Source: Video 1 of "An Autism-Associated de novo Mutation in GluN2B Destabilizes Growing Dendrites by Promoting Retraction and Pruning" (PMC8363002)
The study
The authors express GFP-tagged GluN2B, an NMDA receptor subunit, either wild-type or carrying an autism-associated truncating mutation (724t), in cultured rat neocortical neurons, and use time-lapse imaging to follow how the ends of dendrites behave.

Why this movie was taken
It is the representative example of a neuron expressing wild-type GluN2B (label "WT" in the first frame), to be compared with a mutant-expressing neuron in another movie. The neuron, at 6 days in vitro, was grown on a layer of astrocytes and transfected at day 2 with GFP-GluN2B (not shown) and tdTomato. Only tdTomato, which fills the cell, is displayed; colours are an intensity scale, not different markers. Dendrites were identified as tapered and shorter than the axon; growth cones, not single filopodia, were counted as dendrite tips. Single panel, confocal, 20X objective, 80 images, one every 3 min (14.7 s per scan), over 4 h. Scale bar 25 µm.

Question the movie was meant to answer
How do the terminal dendrites of this neuron change in length and number over 4 h?

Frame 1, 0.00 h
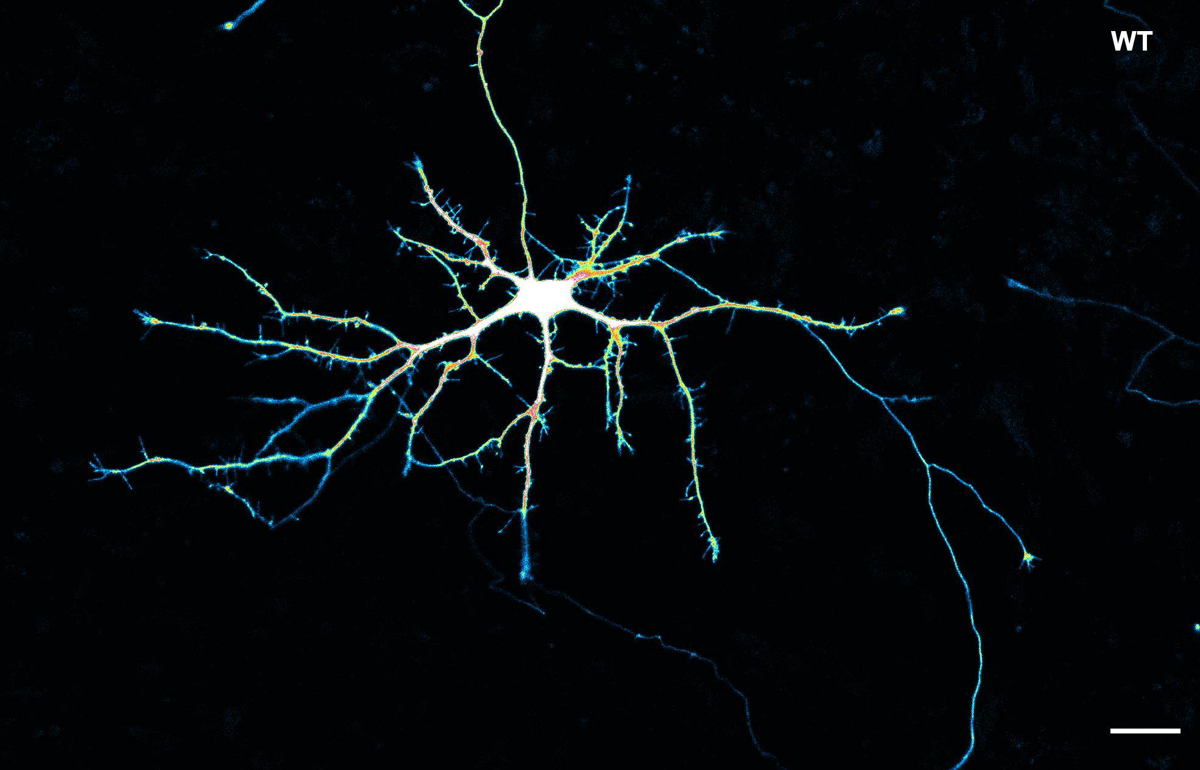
This cortical neuron is in the middle of building its dendritic arbor. Its soma feeds several stout dendrites that taper as they branch, and because tdTomato fills the cytoplasm, its intensity roughly reports local volume, highest in the soma and trunks and falling toward the tips. Some dim, blurred stretches may simply lie above or below the focal plane on the uneven astrocyte layer.

Each dendrite ends in a growth cone, where actin assembly pushes the membrane forward and microtubules follow to consolidate new shaft; when that support fails, the tip stalls or withdraws. The arbor therefore depends on the balance of extension, retraction, branch addition and branch loss. NMDA receptors, which admit calcium in response to glutamate, are known to influence that balance, and GluN2B is the main GluN2 subunit in young cortical neurons. This cell expresses the wild-type subunit, so it sets the reference for the truncated mutant.

At the start, the arbor is already branched but looks immature: fine filopodia stud most shafts, and several tips carry small, spiky or swollen growth cones. The long, thin, even-calibre process running far past the dendrites is probably axon, and so falls outside the dendrite count. A single frame cannot tell which tips are growing.

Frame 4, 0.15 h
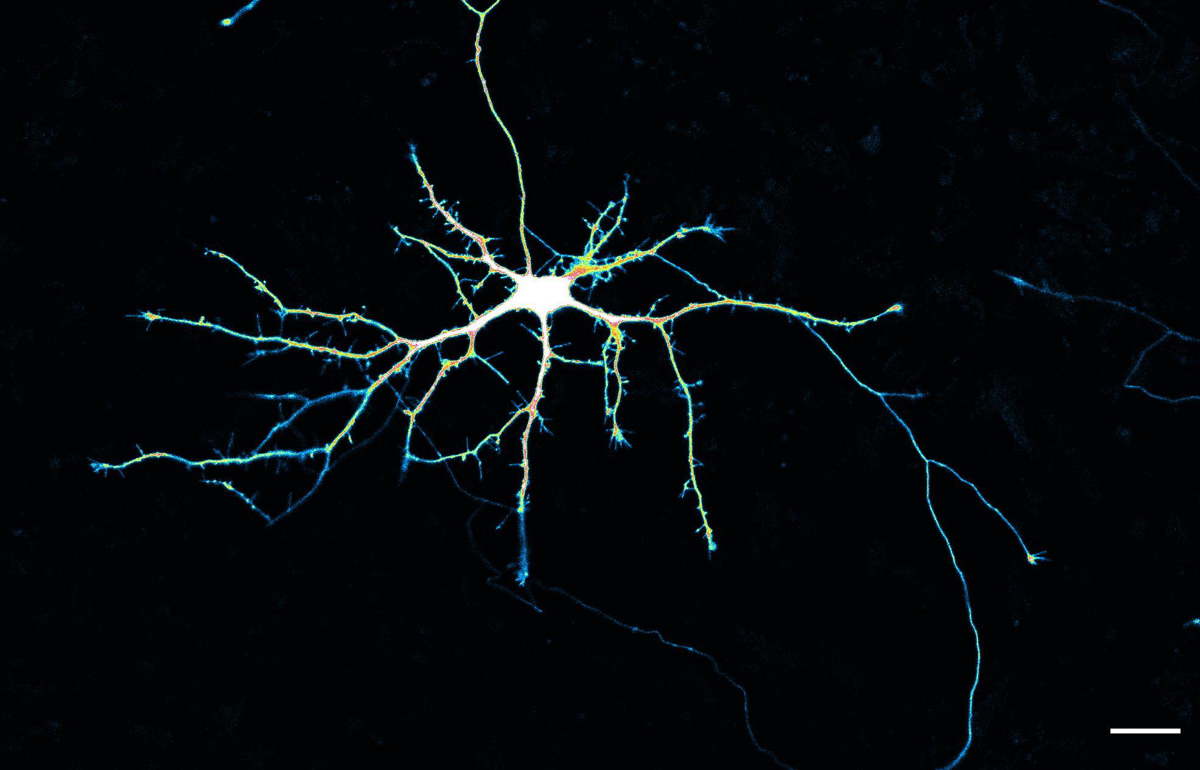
Over these nine minutes the neuron reworks its growth cones while the arbor behind them holds: the trunks and main branch points are all still in place, and no terminal dendrite is clearly gained or lost. The tips act independently. The dendrite reaching up and left from the soma edges forward by a few micrometres, and the upper right one spreads its end into a broader fan. The long descending dendrite on the right does the opposite, pulling in its splayed filopodia to leave a compact, slightly withdrawn tip, and the lowest left dendrite also loses its spray of filopodia.

Filopodia along the shafts also change from scan to scan, a speed that fits actin assembly and disassembly rather than microtubule-based shaft building. That is why single filopodia make poor dendrite tips to count. Since the soma shares a small drift of the field, only movement beyond it counts as growth, and these first steps may not last.

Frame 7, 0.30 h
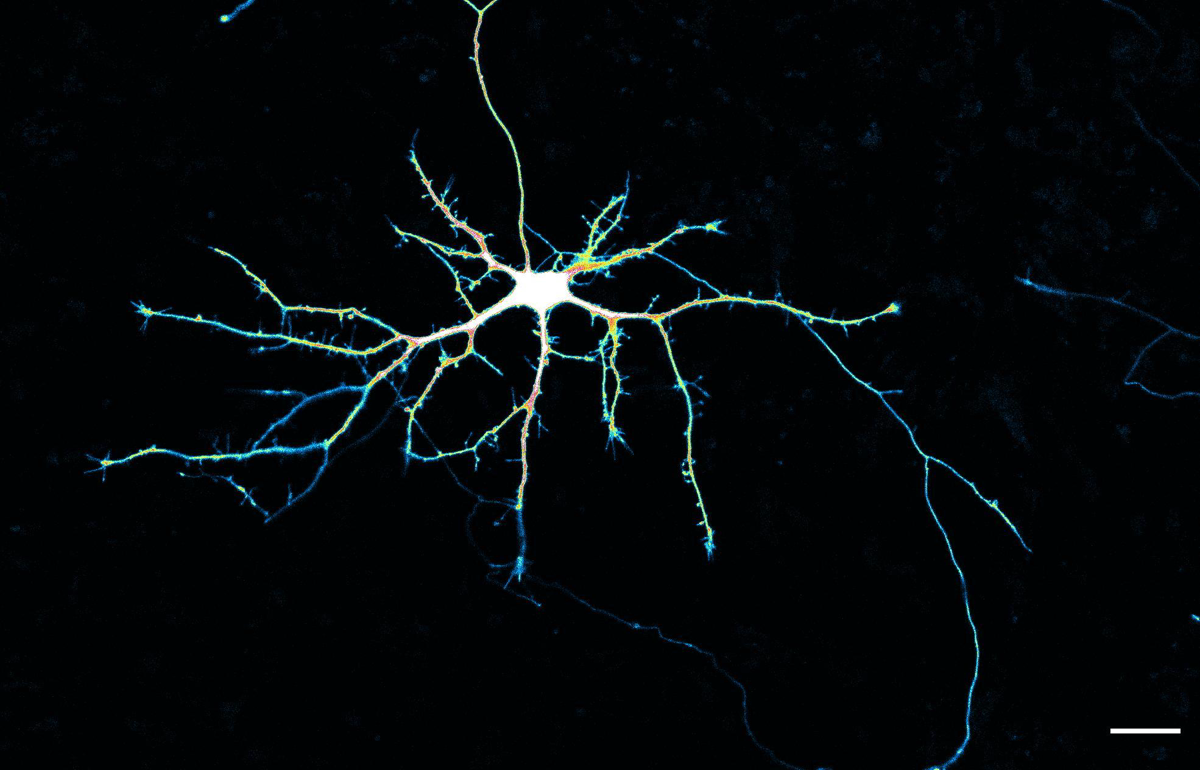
The growth cones keep switching between spread and compact states while the arbor's branching plan stays the same, so the dendrites are mostly exploring rather than building. The long descending dendrite on the right re-forms a spiky tip and advances slightly, and the lowest left one regains its filopodia, so their earlier collapse was a pause. The upper right dendrite has folded up its fan, and the leftmost upper branch withdraws slightly. The central descending dendrite throws out a broad, sideways growth cone, then narrows it without net gain, as expected when actin protrusions are not consolidated by microtubules.

The largest changes are in the thin, probably axonal process on the right, where two side branches pull back over the same minutes. The long one's swollen growth cone retreats steadily for roughly 20 µm, leaving a fine strand anchored near the old tip. That pattern suggests cytoplasm drawn back, probably by actomyosin contraction or microtubule withdrawal, faster than the membrane lets go. The shorter side branch nearer the soma loses about 8 µm of its 15 µm. Their shared timing hints at a common cause in this process, but could be coincidence. Neither should count as a dendrite loss.

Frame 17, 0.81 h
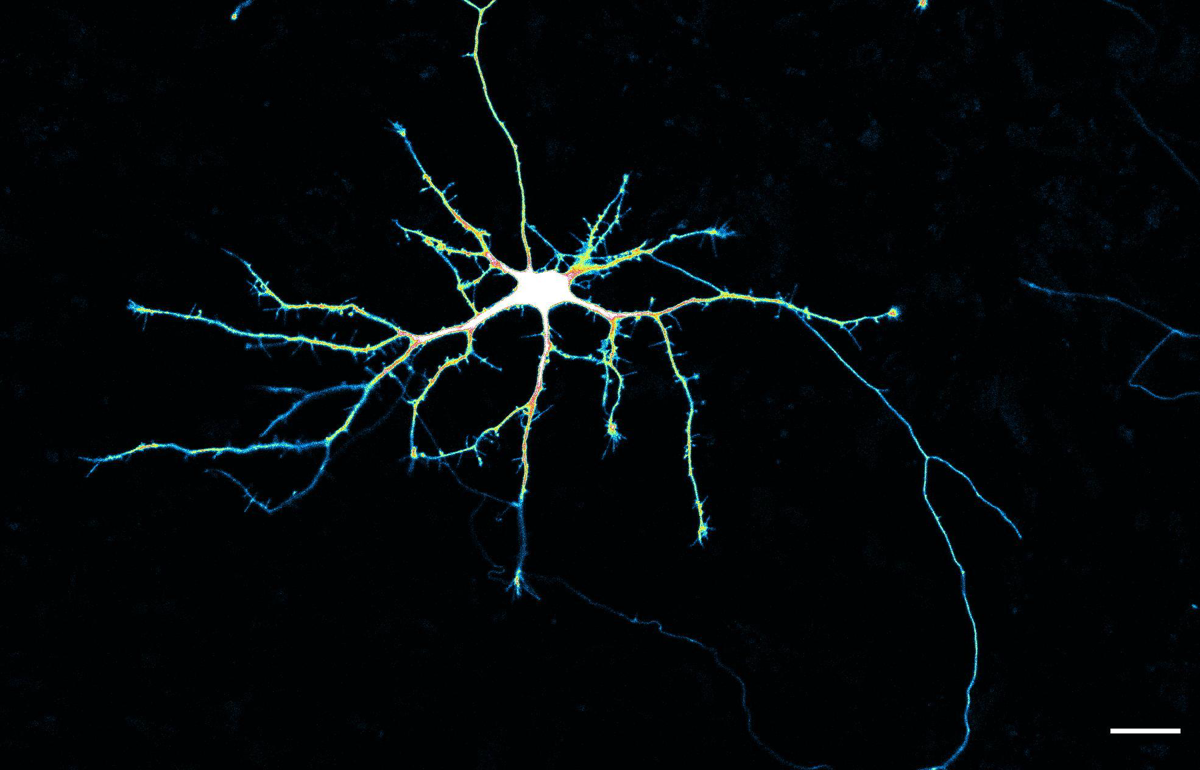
The neuron is now converting some exploration into real shaft while trimming elsewhere, so length is being redistributed rather than simply added. The clearest gain is the dendrite reaching up and left from the soma: after holding near its old position, it extends from about 0.56 h and finishes roughly 10 µm longer, with a broad growth cone on a thin new stretch. That sustained advance suggests microtubules have followed the actin-rich tip. The central descending dendrite and the lowest left one each gain about 5 µm.

The clearest dendritic loss is in the shorter of the two upper left branches. Its filled shaft draws back by about 12 µm, leaving a thin, dim strand along the old path. The long descending dendrite on the right loses about 5 µm despite its earlier recovery, and two dim lower left branches shorten by roughly 4 to 6 µm. Neighbouring branches thus diverge, pointing to local control, perhaps by calcium, adhesion or cytoskeletal supply, which tdTomato cannot distinguish.

No terminal dendrite is clearly gained or lost. In the probable axon, the long side branch's swelling disperses and its thin strand shortens only slightly, but the shorter side branch is pruned almost completely.

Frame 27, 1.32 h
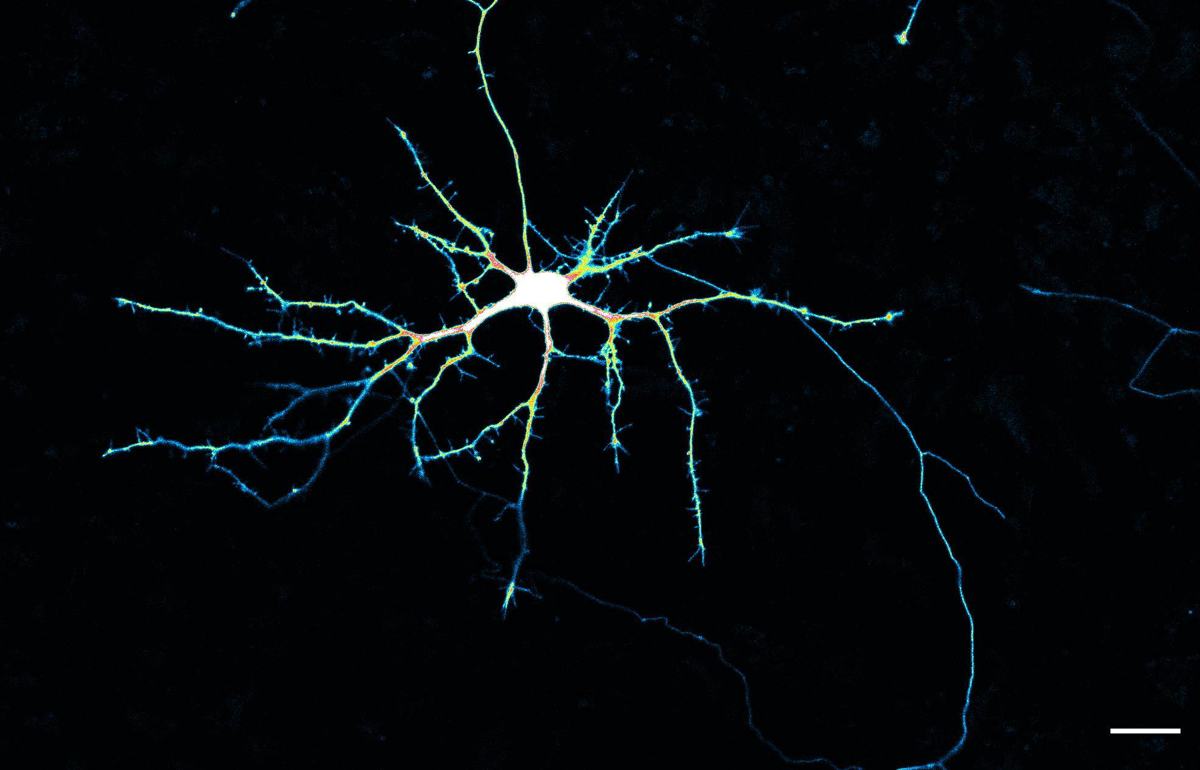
The neuron is now extending several dendrites at once, and some of the earlier gains and losses are reversing. The long descending dendrite on the right advances steadily by about 8 µm, more than recovering its recent loss, while its swollen tip slims into new shaft. The short dendrite beside it, the upper right one and the leftmost upper branch each gain roughly 5 µm, so microtubules have probably entered these tips. The central descending dendrite repeatedly fans and narrows its growth cone but ends with only a modest gain, much of its final reach being a slender leading protrusion.

The lowest left dendrite instead withdraws about 8 µm, mostly between 0.96 and 1.16 h, undoing its earlier extension. The dendrite reaching up and left from the soma keeps its new length while its broad growth cone collapses, consistent with consolidation.

To the right of the soma, two steep sister branches had run together into one tip. The right-hand sister now thins along its last 8 µm or so to a faint strand, mostly after 1.1 h, leaving the tip to the left-hand one. No terminal dendrite has yet clearly gone. The probable axon branch retracts further, by about 9 µm, while a separate growth cone of uncertain origin advances into the field from above.

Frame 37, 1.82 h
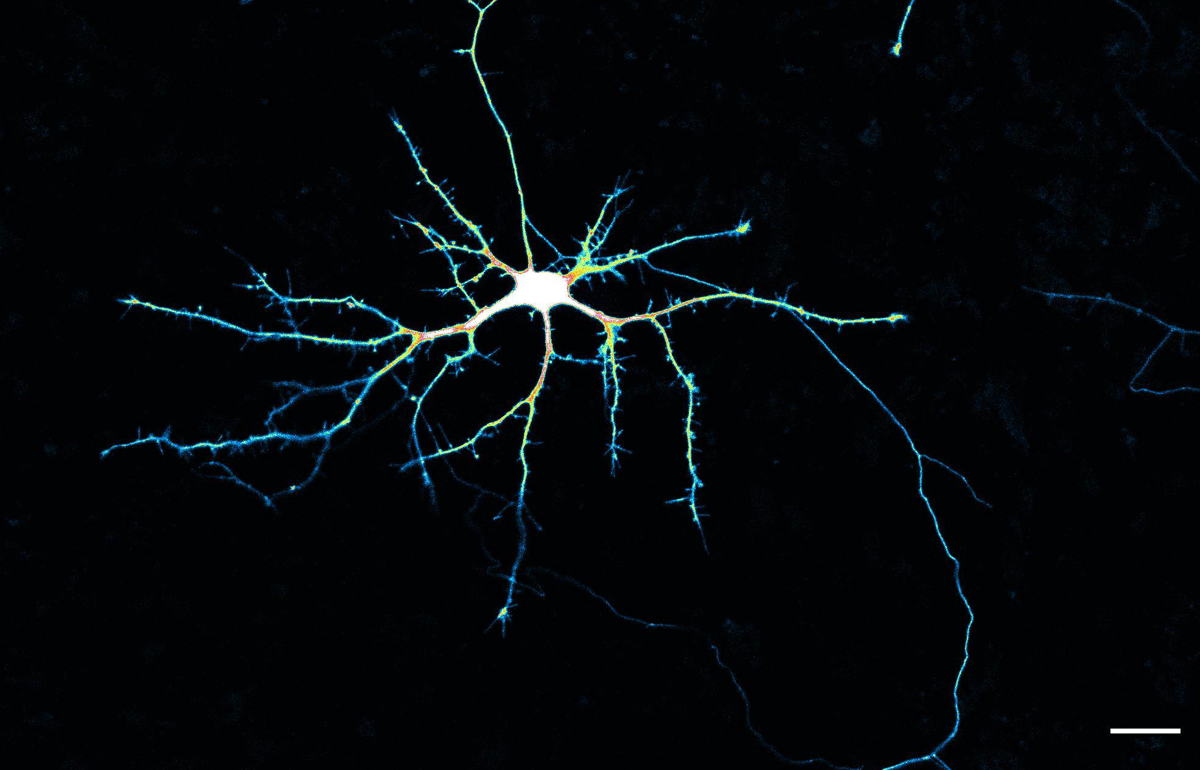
The neuron is again trading length between neighbouring tips, and fine new processes begin to appear. The clearest growth is below and left of the soma, where two branches whose tips had met now pass each other. After about 1.57 h the descending one gains roughly 10 µm, and the one reaching left from the central dendrite gains about 6 µm. Contact did not make them withdraw, so self-avoidance may be weak here, or they lie at slightly different depths.

The central dendrite's growth cone body advances about 7 µm, catching up with its slender leading protrusion. That suggests cytoplasm, probably with microtubules, has filled the path actin explored.

The long descending dendrite on the right edges forward until about 1.47 h, then withdraws by some 12 µm, leaving a faint strand, probably membrane still attached. Its earlier gain was therefore not stabilised. The steep dendrite right of the soma also drops back by about 6 µm, then fans out partway along its strand.

Left of the soma, a side process reaches about 10 µm past the branch it crosses, still as thin as a filopodium. Another fine process, tipped by a small swelling, grows about 12 µm from where a faint axon-like process meets the central dendrite; it may be that axon crossing over. The probable axon branch on the right retracts another 6 µm or so.

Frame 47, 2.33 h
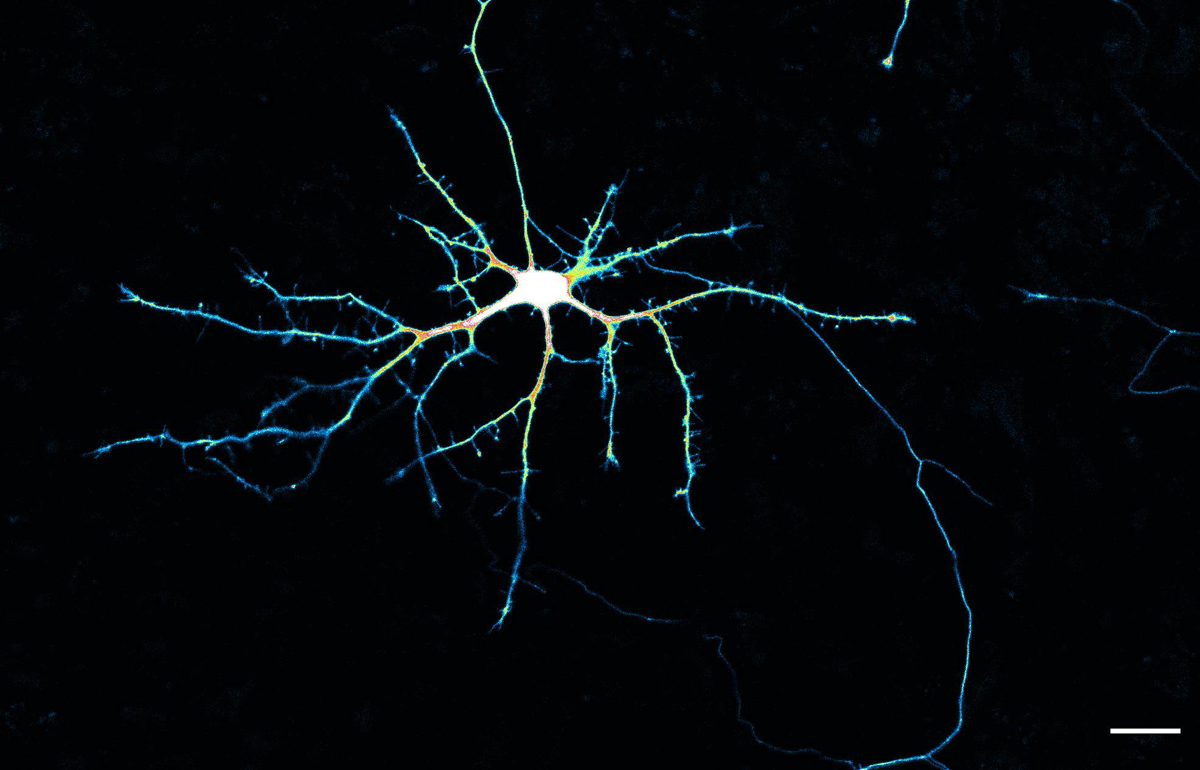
The neuron is still remodelling individual tips rather than expanding the whole arbor, and one dim branch is nearly lost. That branch, the upper of the overlapping lower left ones, shrinks by about 6 µm to a stub between about 1.8 and 2.1 h, leaving a faint strand. Because it lies out of focus, its exact end is uncertain.

The two crossing branches below and left of the soma keep growing: the one from the central dendrite gains another 6 to 8 µm, and the descending one's growth cone moves forward about as far. Their continued advance further weakens the case for contact-induced retreat.

The long descending dendrite on the right ends its withdrawal and recovers a few micrometres. Just behind its tip, a side protrusion persists and acquires a swollen end by about 1.97 h. This could be a nascent fork, but it is too short to count as a branch. The short dendrite beside it briefly extends a fine protrusion, then compacts into a spiky tip about 3 µm back. The fine side process left of the soma draws back to a short, swollen stub.

The upper right and central dendrites slim their growth cones with little net gain, while the lowest left extends mainly a thin protrusion. At the far right, axon-like tips stop retracting, and one rebuilds a growth cone.

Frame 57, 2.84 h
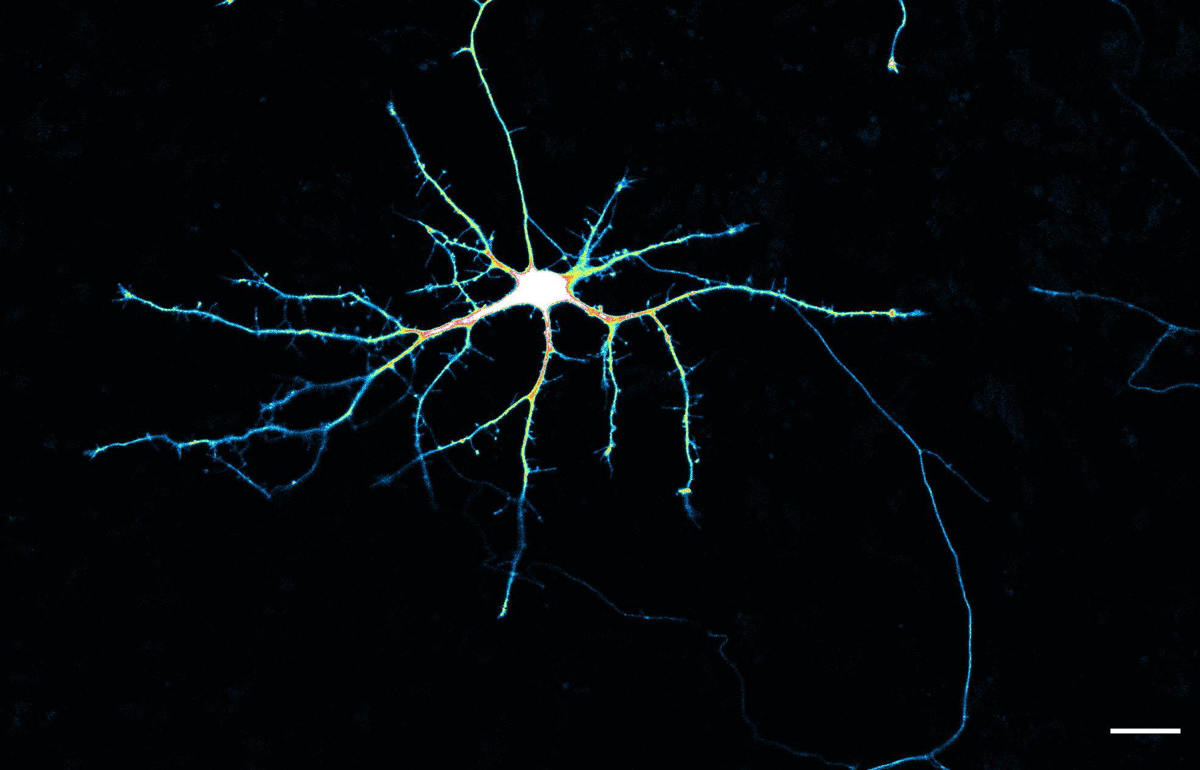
The neuron now starts new side branches while established neighbours give ground, so the arbor is being rebalanced by addition as well as by growth. On the central descending dendrite, a filopodium holds its place and lengthens into a side process of about 10 µm. Left of the soma, the short side process advances again from its swollen stub, gaining about 10 µm behind a spiky tip. Both remain slender, so they are candidates rather than certain dendrites. Just above, the short upper left branch draws back its filled shaft by 4 to 8 µm.

The branch reaching left from the central dendrite gains another 6 to 7 µm, its third sustained advance, while the descending branch it crossed dims and slips back a few micrometres. That late pullback is too small and delayed to establish contact repulsion. A thin branch that bridged from the central dendrite to its right-hand neighbour lets go at about 2.4 h and recoils about 6 µm, so some contacts are not kept.

The central dendrite spreads its growth cone around 2.48 h, then collapses it and withdraws about 5 µm, another probe that was not consolidated. The lowest left dendrite fills its thin leading protrusion, while the rightward dendrite extends a fine tip ahead of a swelling that stays put.

On the long descending dendrite, the swollen end settles against the shaft and the stretch beyond fades. The far-right axon-like tip retracts about 7 µm, so its rebuilt growth cone did not last.

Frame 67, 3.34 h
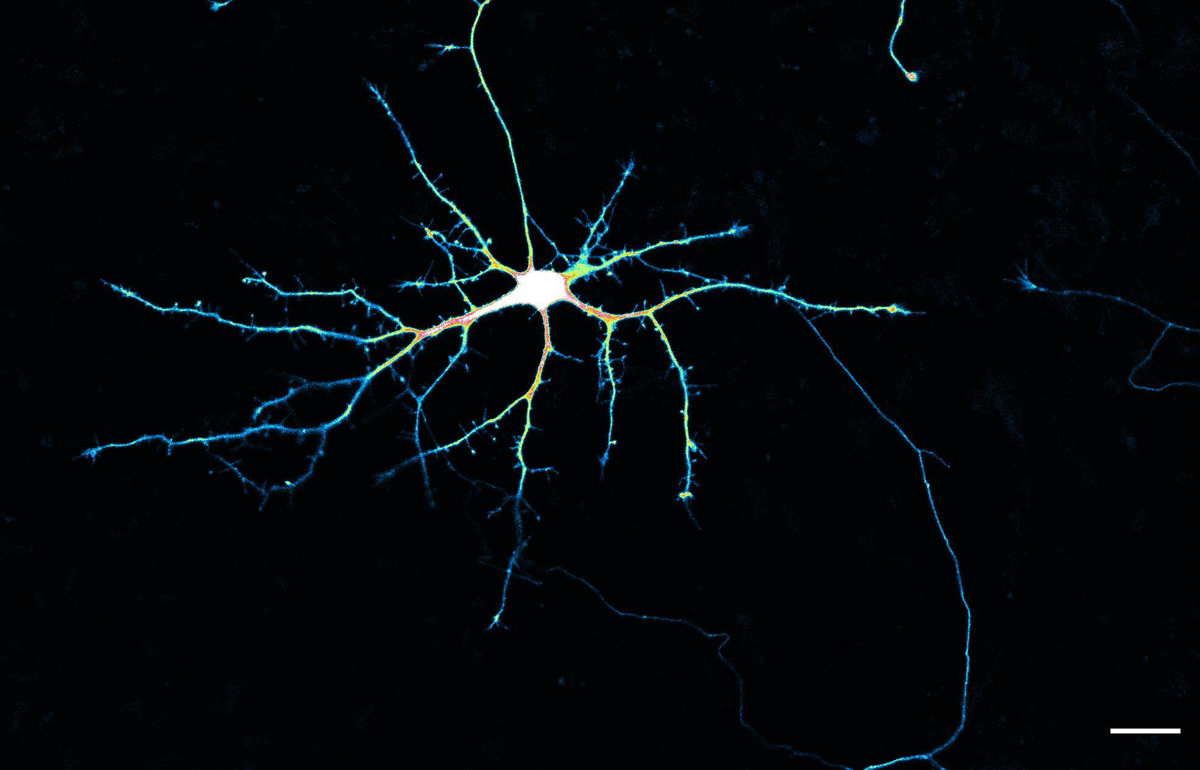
Growth now outweighs retraction among the visibly changing dendrites, making this one of the more expansive intervals so far. The dendrite reaching up and left from the soma advances in small steps by about 9 µm, with shaft filling behind its tip; this fits microtubules following actin protrusion. The steep, short dendrite to the right of the soma gains roughly 7 µm, mostly before 3.09 h, then slips back slightly, while its retreating sister thins further. The leftmost upper branch adds about 6 µm, and the central descending dendrite regains most of its recent loss.

Both young side branches strengthen. The one left of the soma spreads a growth cone around 3.04 h and now reaches about 20 µm beyond the branch it crosses, so it meets the growth cone criterion for a dendrite tip. The one on the central dendrite keeps its roughly 10 µm and fills with a swollen, branched end. The short upper left branch instead loses about 5 µm.

The two crossing branches hold their lengths, still showing no clear retreat after contact. A side process on the tall ascending process lengthens late by roughly 8 to 10 µm, too recently to call a stable branch.

The axon-like side branch on the lower right retracts nearly 20 µm, fastest after 3.19 h, whereas the axon-like tip at far right spreads a new growth cone. Retraction is therefore local, not a general decline of the culture.

